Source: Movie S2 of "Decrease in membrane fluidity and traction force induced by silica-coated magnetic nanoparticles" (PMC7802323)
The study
The authors treat cultured human embryonic kidney cells (HEK293) with 50-nm silica-coated magnetic nanoparticles that have a cobalt ferrite core and contain the dye rhodamine B isothiocyanate, and examine biophysical properties of the cells, including their membrane, the forces they exert and their movement.

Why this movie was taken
It is one of three movies used to track individual cells: untreated, 0.1 µg/µL (this one, labelled in the frames) and 1.0 µg/µL. Cells were treated for 12 h on a dish, then seeded sparsely on a fibronectin-coated array of PDMS pillars (each 900 nm wide) and filmed with a live-cell movie analyser. Single greyscale panel, apparently transmitted light; no fluorescent marker is shown. The paper does not identify the dark round spots in the background. The printed clock runs from 00:00 to 24:00 (h:min) over 73 frames, so about 20 min per frame if evenly spaced; the methods instead mention imaging every 5 min for 6 h. Scale bar 100 µm.

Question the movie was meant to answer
How do individual cells given the low nanoparticle dose behave and move on the pillars over 24 h?

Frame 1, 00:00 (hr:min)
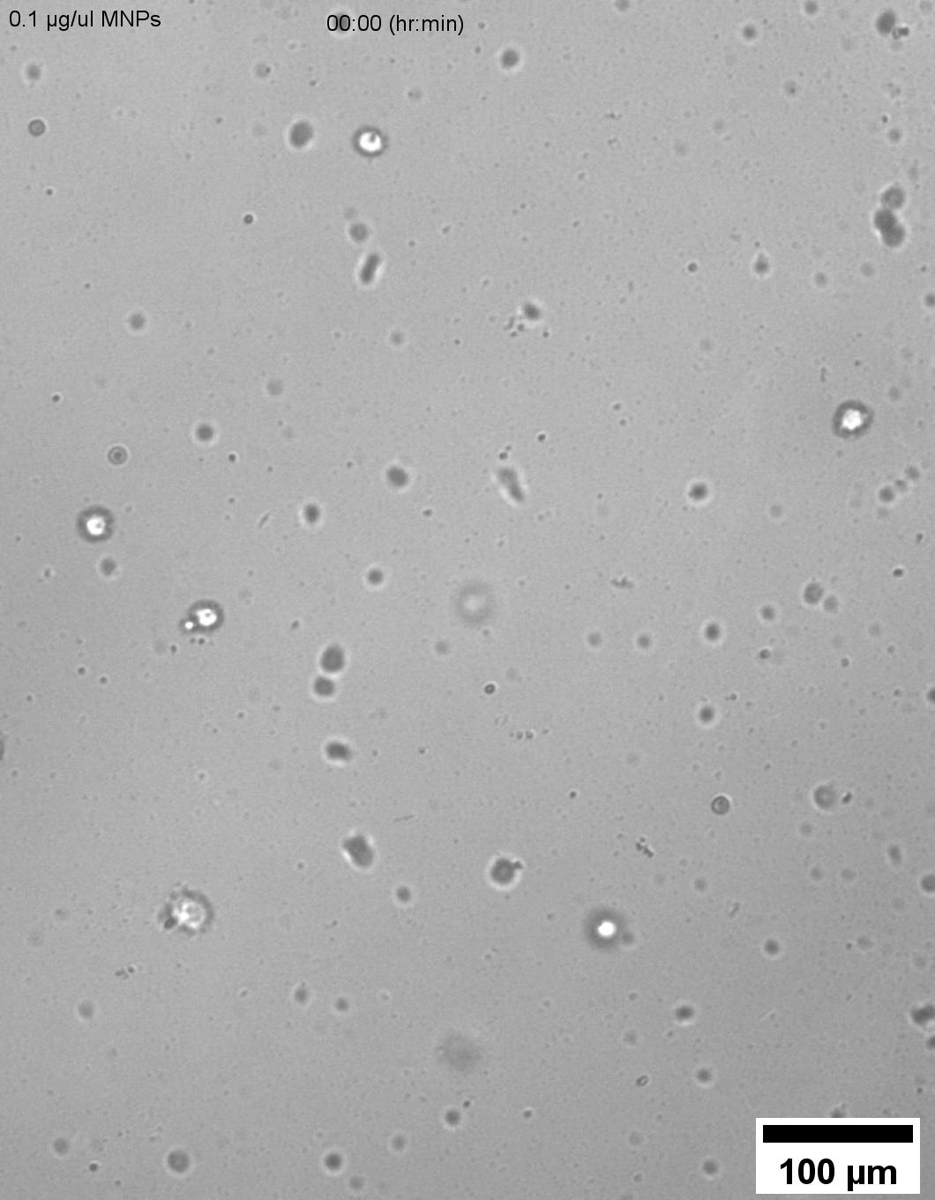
The actors are single HEK293 cells, epithelial-like kidney cells that grip fibronectin through integrins, which link to actin filaments pulled by myosin II. In adherent cells generally, actin polymerisation pushes the edge outward, new adhesions hold it, and contraction pulls the body along. On PDMS pillars, that contraction bends the posts, so deflection reports force; these 900-nm posts are not resolved here, so the movie can show only shape and displacement. The cells spent 12 h with 0.1 µg/µL nanoparticles, probably internalising them by endocytosis. The experiment asks whether that load alters attachment, spreading and migration; transmitted light cannot show where the particles are.

At 00:00 the likeliest cells are still rounded and unspread. About half a dozen sparse bodies, roughly 15–25 µm across, have bright, lens-like centres inside dark rims, as expected of thick, rounded cells soon after seeding; none shows a clear lamella. One carries a small bright satellite, possibly a bleb or adhering fragment, and another has an irregular, granular outline. Two faint, blurred bodies probably lie outside the focal plane, perhaps still settling. The many dark round spots remain unidentified, so I would not count them as cells; persistence, spreading or independent movement will help decide. One frame cannot establish viability or motility.

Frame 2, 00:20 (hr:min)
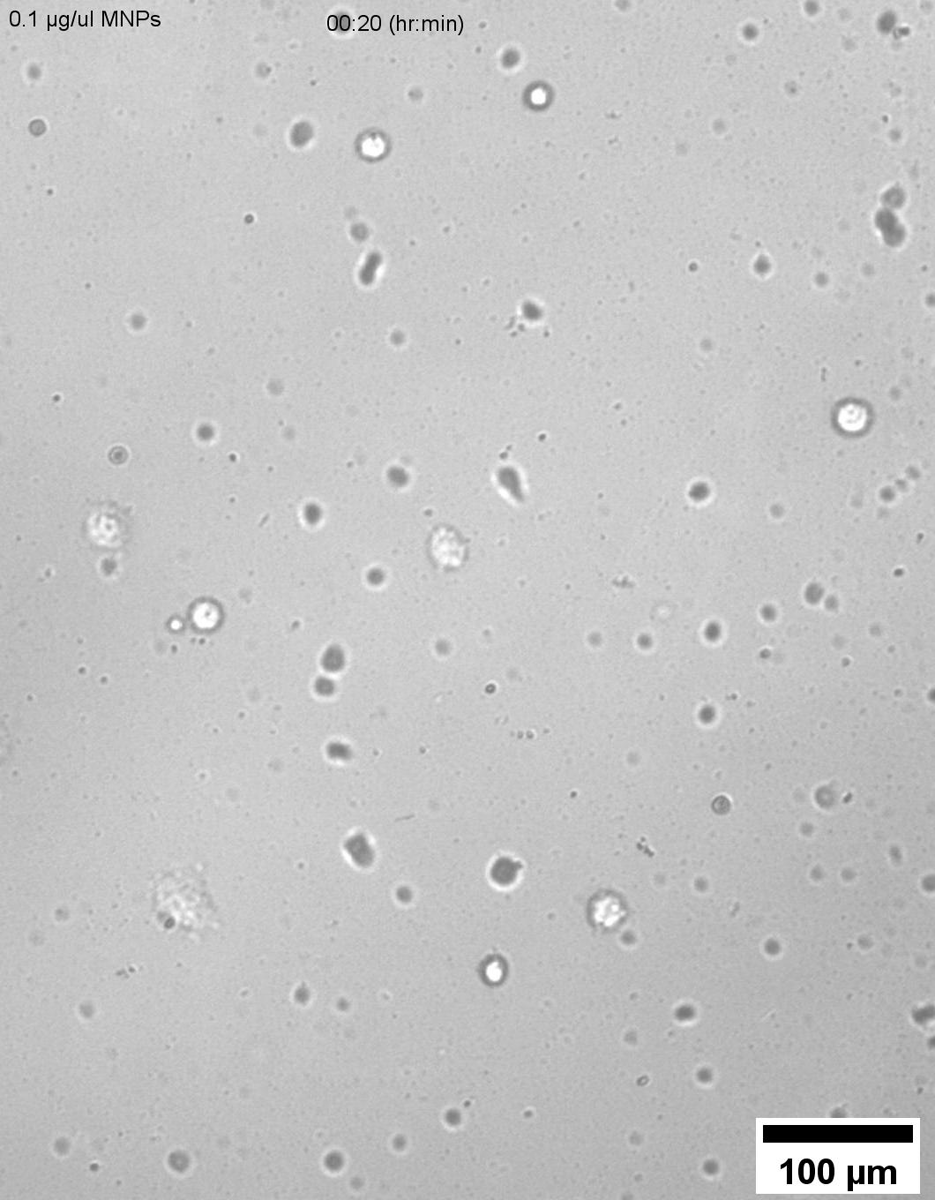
The cells are switching from settling to gripping the fibronectin, and some are ahead of others. The granular cell, already the most advanced, widens from roughly 30 to 45 µm and gains a ragged margin, while a rounded neighbour loses its bright centre and dark rim as it flattens. Early spreading like this probably reflects integrin binding and actin-driven edge extension outpacing cortical tension. A slight focus shift may exaggerate the contrast change, but not the wider outline.

Other cells stay round, so attachment is not synchronous. Both blurred bodies are gone, and sharp cells now lie about 40–60 µm from where they were, one granular and one still refractile. If these are the same cells, they sank and drifted before attaching, which is not migration. Another round cell has newly appeared, probably also by settling.

The small satellite has moved away from its cell, making an attached bleb unlikely. The dark spots hold their positions, consistent with fixed features of the substrate or optics.

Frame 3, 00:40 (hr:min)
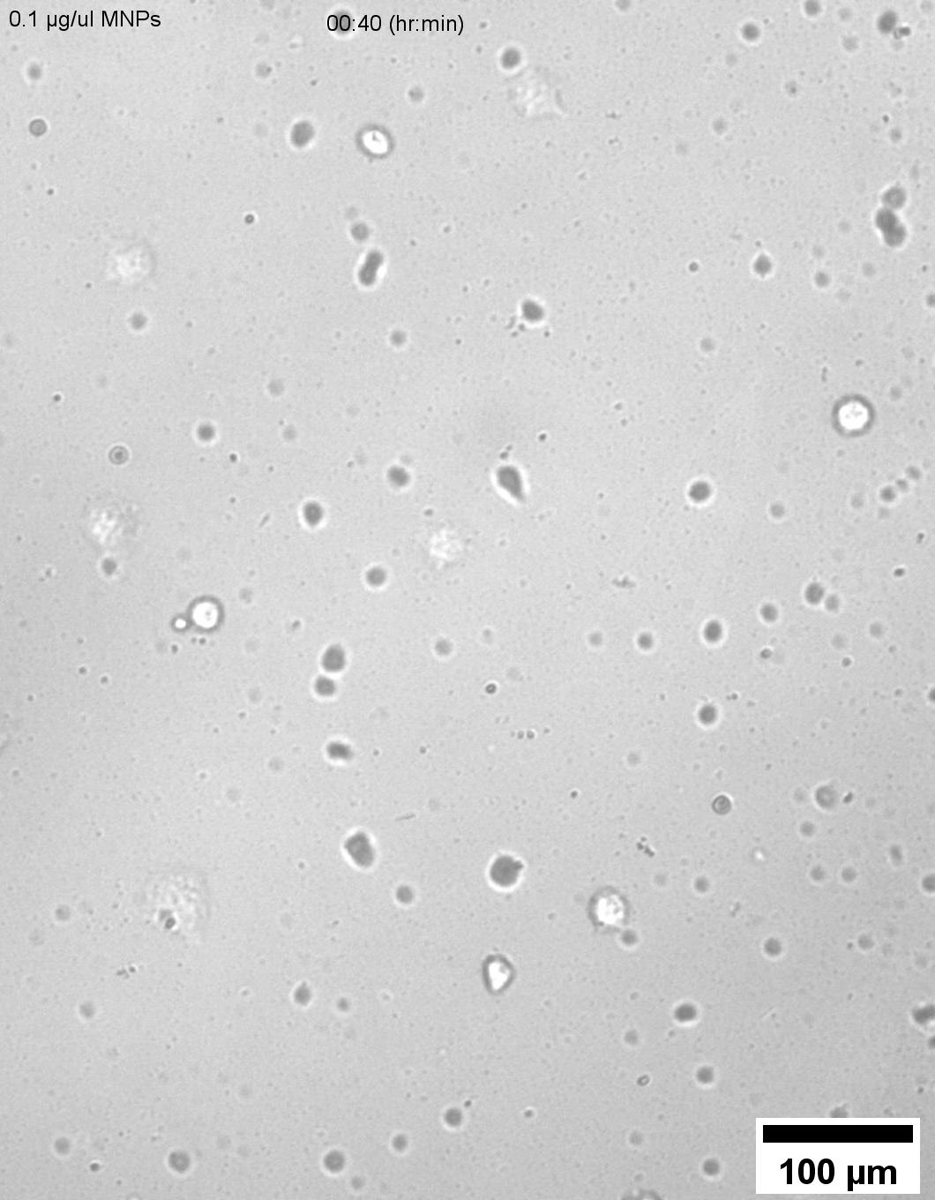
Spreading now takes over in several cells. The small refractile cell near the top has lost its bright centre and dark rim, and at the same site a thin, granular cell about 35 µm across has replaced the 19-µm sphere. Another flattened cell sits at upper left where none was visible at 00:20, so it probably landed and spread within this interval. The central cell also loses its rim, and the two cells at left have broader, fainter margins. Actin-driven edge extension, stabilised by new integrin adhesions, probably drives this.

Centres barely move as these cells widen, so they are spreading in place, not migrating. One refractile cell becomes teardrop-shaped and another oval, perhaps early asymmetric adhesion; others stay round. Low-dose cells can clearly spread, but judging any delay needs the untreated movie.

The satellite is again almost touching its cell, so I was too quick to discount a tethered bleb or fragment.

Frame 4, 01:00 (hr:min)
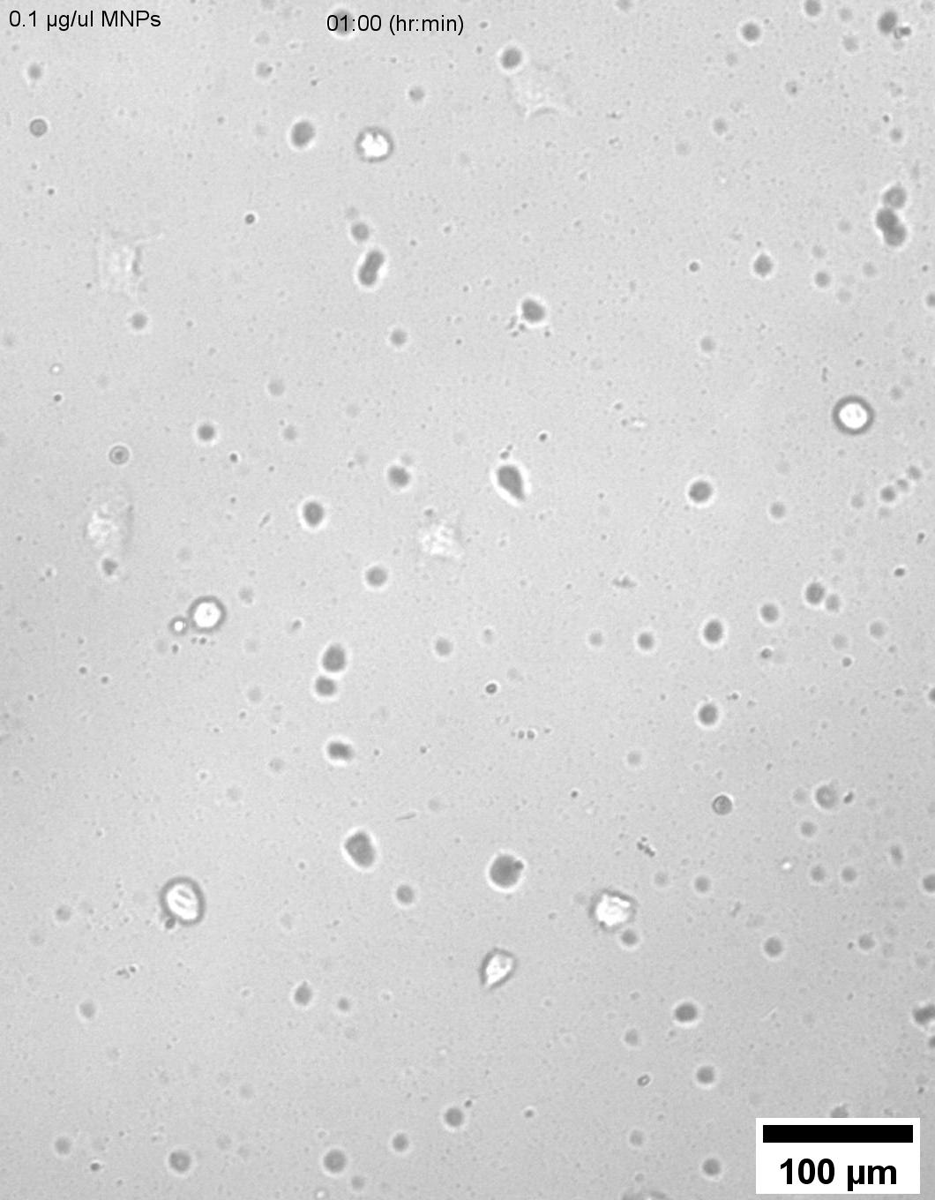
The most advanced cell, at lower left, has given up its spread shape, probably because it is entering mitosis. At 00:40 it was a thin, granular cell about 45 µm wide; now, at the same site, it is a refractile oval of roughly 26 × 30 µm with a thick dark rim. Two short, parallel dark bars cross its bright interior, as expected of the two faces of a metaphase plate seen edge-on, or of chromosomes just parting. In mitotic rounding generally, adhesions are dismantled while cortical actomyosin tension and osmotic pressure round the cell (PMC7423972). Simple retraction or early death could also round it, so division into two daughters would be the test.

Other cells keep flattening. The upper-left cell now has thin, angular margins and the top cell has pointed corners, suggesting adhesion at discrete sites. The lower-right refractile cell becomes jagged, and the teardrop-shaped one is now pointed at both ends, probably early polarised attachment. At least two cells remain round and nearly stationary, and there is no sustained migration yet.

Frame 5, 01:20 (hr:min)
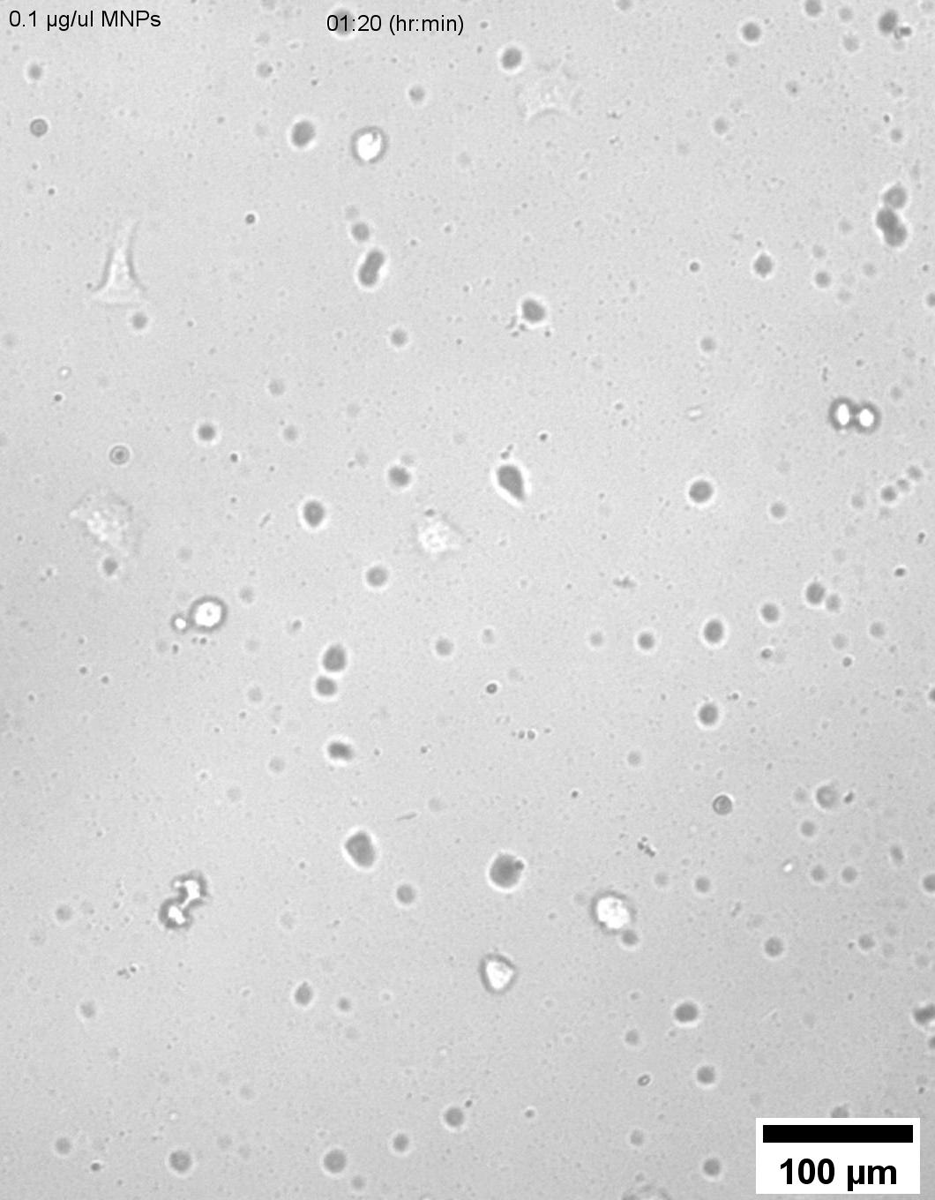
Two cells are now dividing, which supports the mitotic reading of the lower-left cell. Its refractile oval has become two joined lobes about 20 µm apart, separated roughly perpendicular to the earlier dark bars, as expected when a spindle pulls chromosomes apart and an actomyosin ring cleaves between them. Their knobbly outlines are probably cortical blebs, common in cytokinesis; apoptosis also blebs, so respreading would be the test. The round cell at far right has also become two small, touching refractile bodies about 15 µm apart. Its persistent roundness was therefore probably mitotic rather than simply slow attachment.

The upper-left cell has pulled into a triangle about 50 µm tall with concave sides. In adherent cells, such sides form where actomyosin tension draws in the edge between anchored corners. The left cell extends its upper-left margin, whereas the cell pointed at both ends has lost its lower tip and become stubbier, suggesting that its early adhesions were reversible.

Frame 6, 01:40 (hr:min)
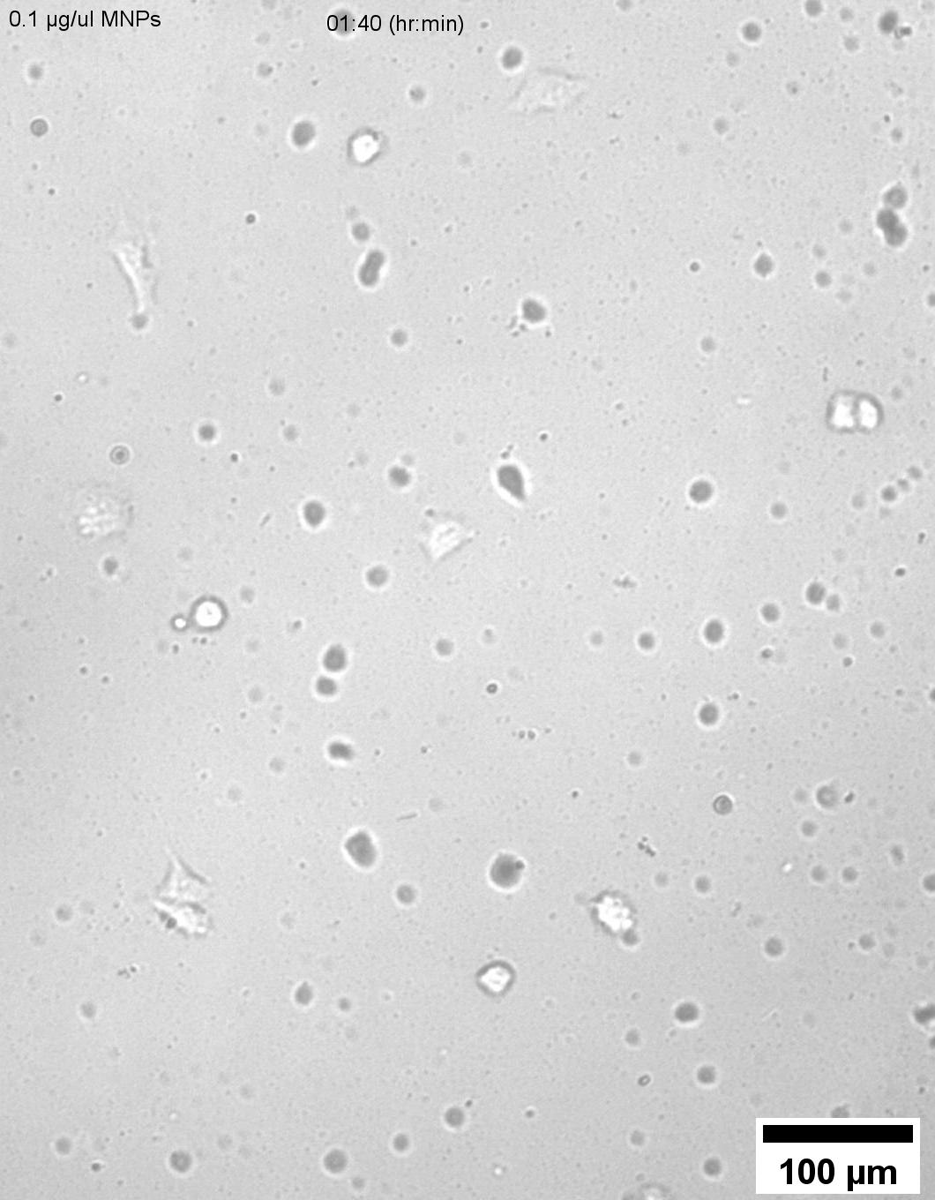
The lower-left daughters are leaving cytokinesis and gripping the substrate again, which supports division over apoptosis. Within 20 min their blebbed, refractile lobes have flattened: the upper daughter is thin with a long, pointed process, while the lower is thicker and granular. They remain in contact. After mitosis, cells generally lower cortical tension and rebuild integrin adhesions, probably what is happening here. The far-right daughters have broadened and pressed together into a pair about 35 µm across, still refractile and therefore at an earlier stage.

The upper-left cell has reversed its shape. Its broad lower base has collapsed into a narrow tail and its upper part has widened, suggesting that contraction detached a lower corner while protrusion shifted upward. Its body has moved only about 10 µm, so this is repolarisation more than sustained migration.

The top cell elongates to about 50 µm and the central cell becomes angular, whereas the left cell has withdrawn its upper-left extension. The round cell with the satellite remains unspread.

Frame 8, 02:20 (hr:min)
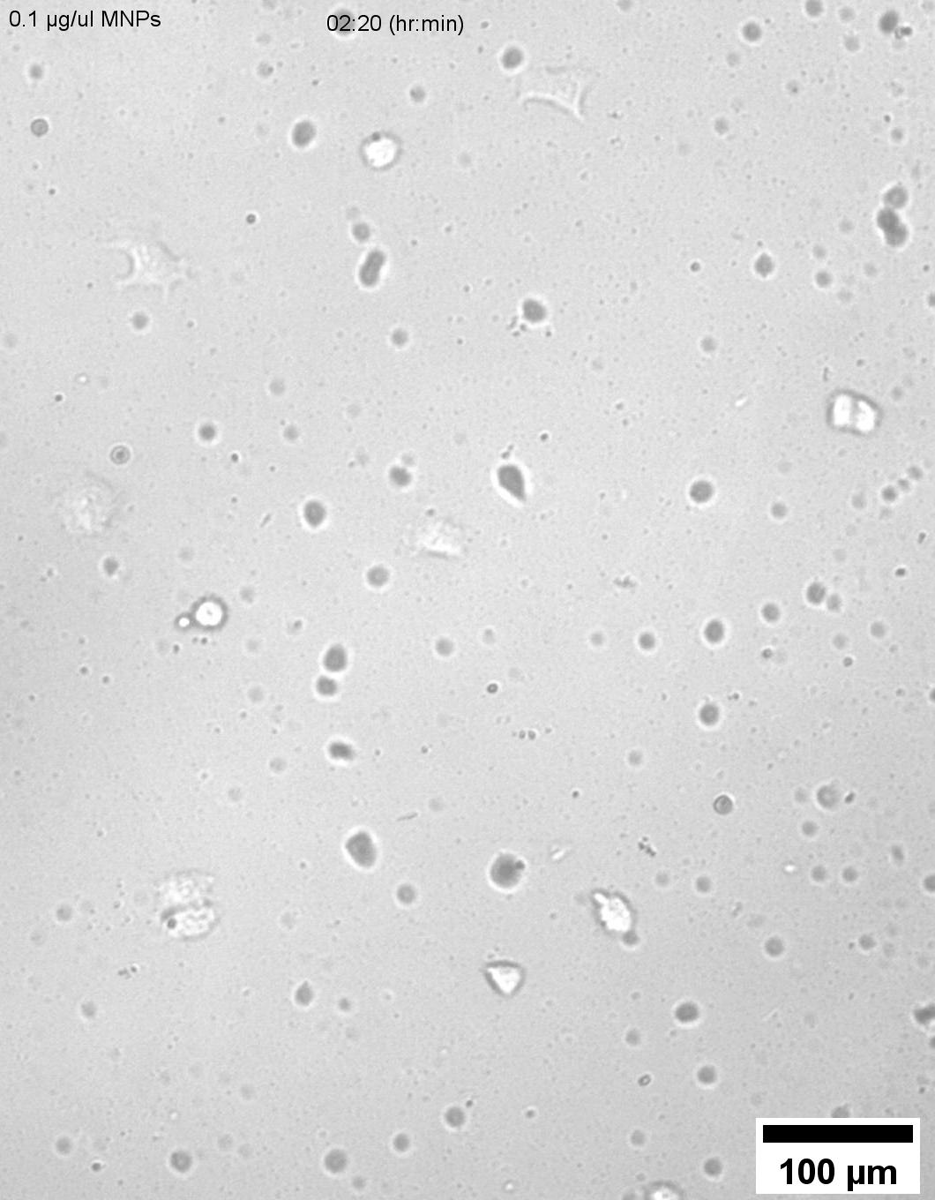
The spread cells now change shape repeatedly, forming and losing protrusions without keeping one front. The upper-left cell pushes its top margin leftward by 02:00, then withdraws its long lower tail and gathers into a compact, several-pointed body by 02:20. Its centre shifts only about 10 µm, to the right, away from that protrusion. Adhesions are probably competing around the edge, with myosin contraction detaching the weaker ones. The top cell likewise goes from four-cornered to deeply concave below, whereas the left cell thins and shifts about 10 µm toward its new upper-left margin.

Spreading also reaches late starters: the round cell near the top broadens and loses much of its dark rim, and the low refractile cell goes from a two-ended spindle to a triangle while staying thick.

The lower-left daughters flatten side by side, the upper one losing its long process. The far-right pair stays refractile an hour after apparent division, so its respreading test is still unmet. The cell with the satellite has not spread.

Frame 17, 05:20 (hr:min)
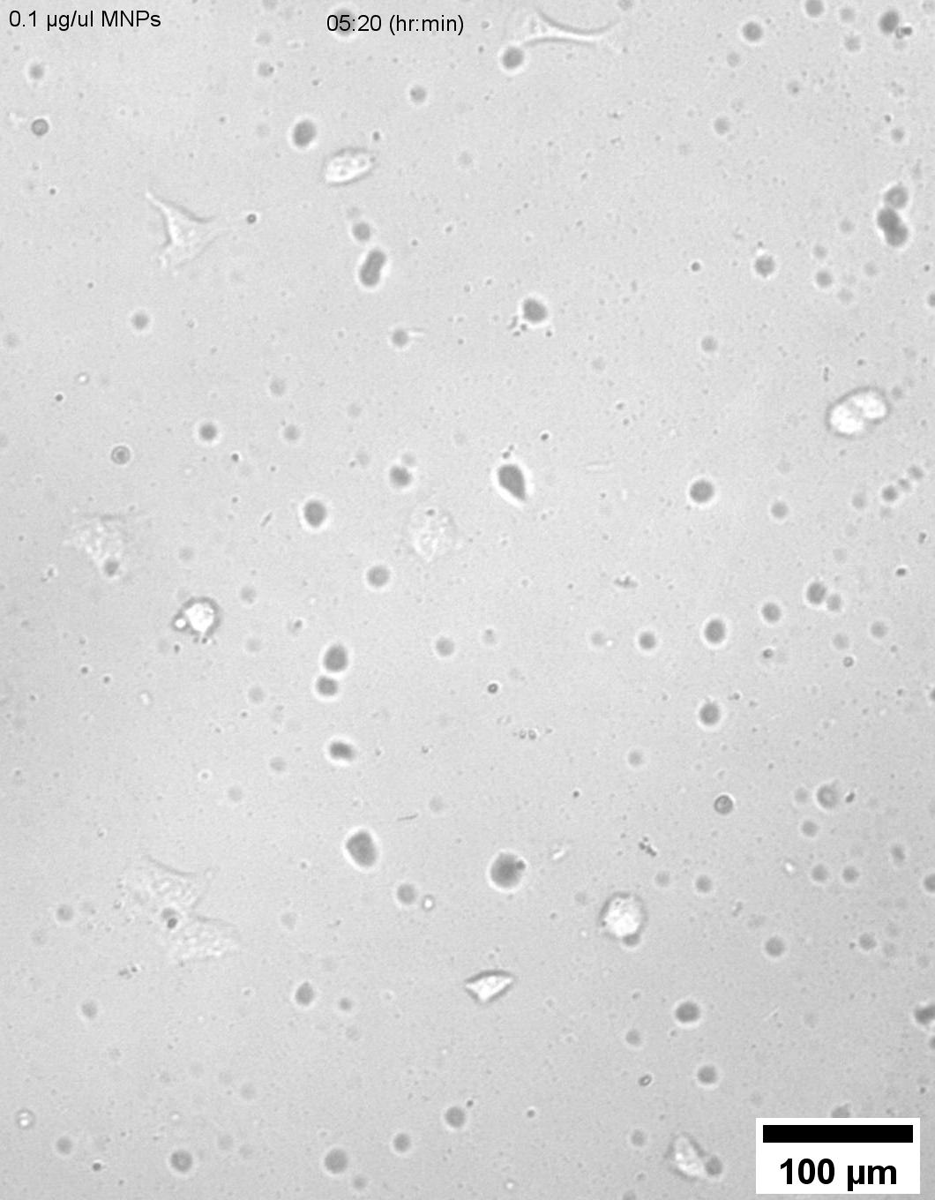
Some cells now turn protrusion into sustained migration. The top cell advances upward about 40 µm in three hours, trailing a long tail that is gone by 05:20, leaving a concave-backed spindle about 75 µm long. The upper-left cell first stretches a tail, then from 04:00 becomes a crescent with its convex edge leading, and ends about 33 µm up and right. Actin growth at one edge, with myosin releasing the rear, probably drives both.

The left cell drifts about 25–30 µm downward over a dark spot that stays put beneath it, whereas the central cell spreads into a disc without travelling. Spreading does not require migration.

The lower-left daughters thin and roughly double their spacing while still touching, firmly supporting division. The far-right pair broadens late but remains thick. The round cell near the top flattens, elongates and shifts about 24 µm. The cell with the satellite turns lumpy only after 04:40; this could be blebbing or delayed attachment.

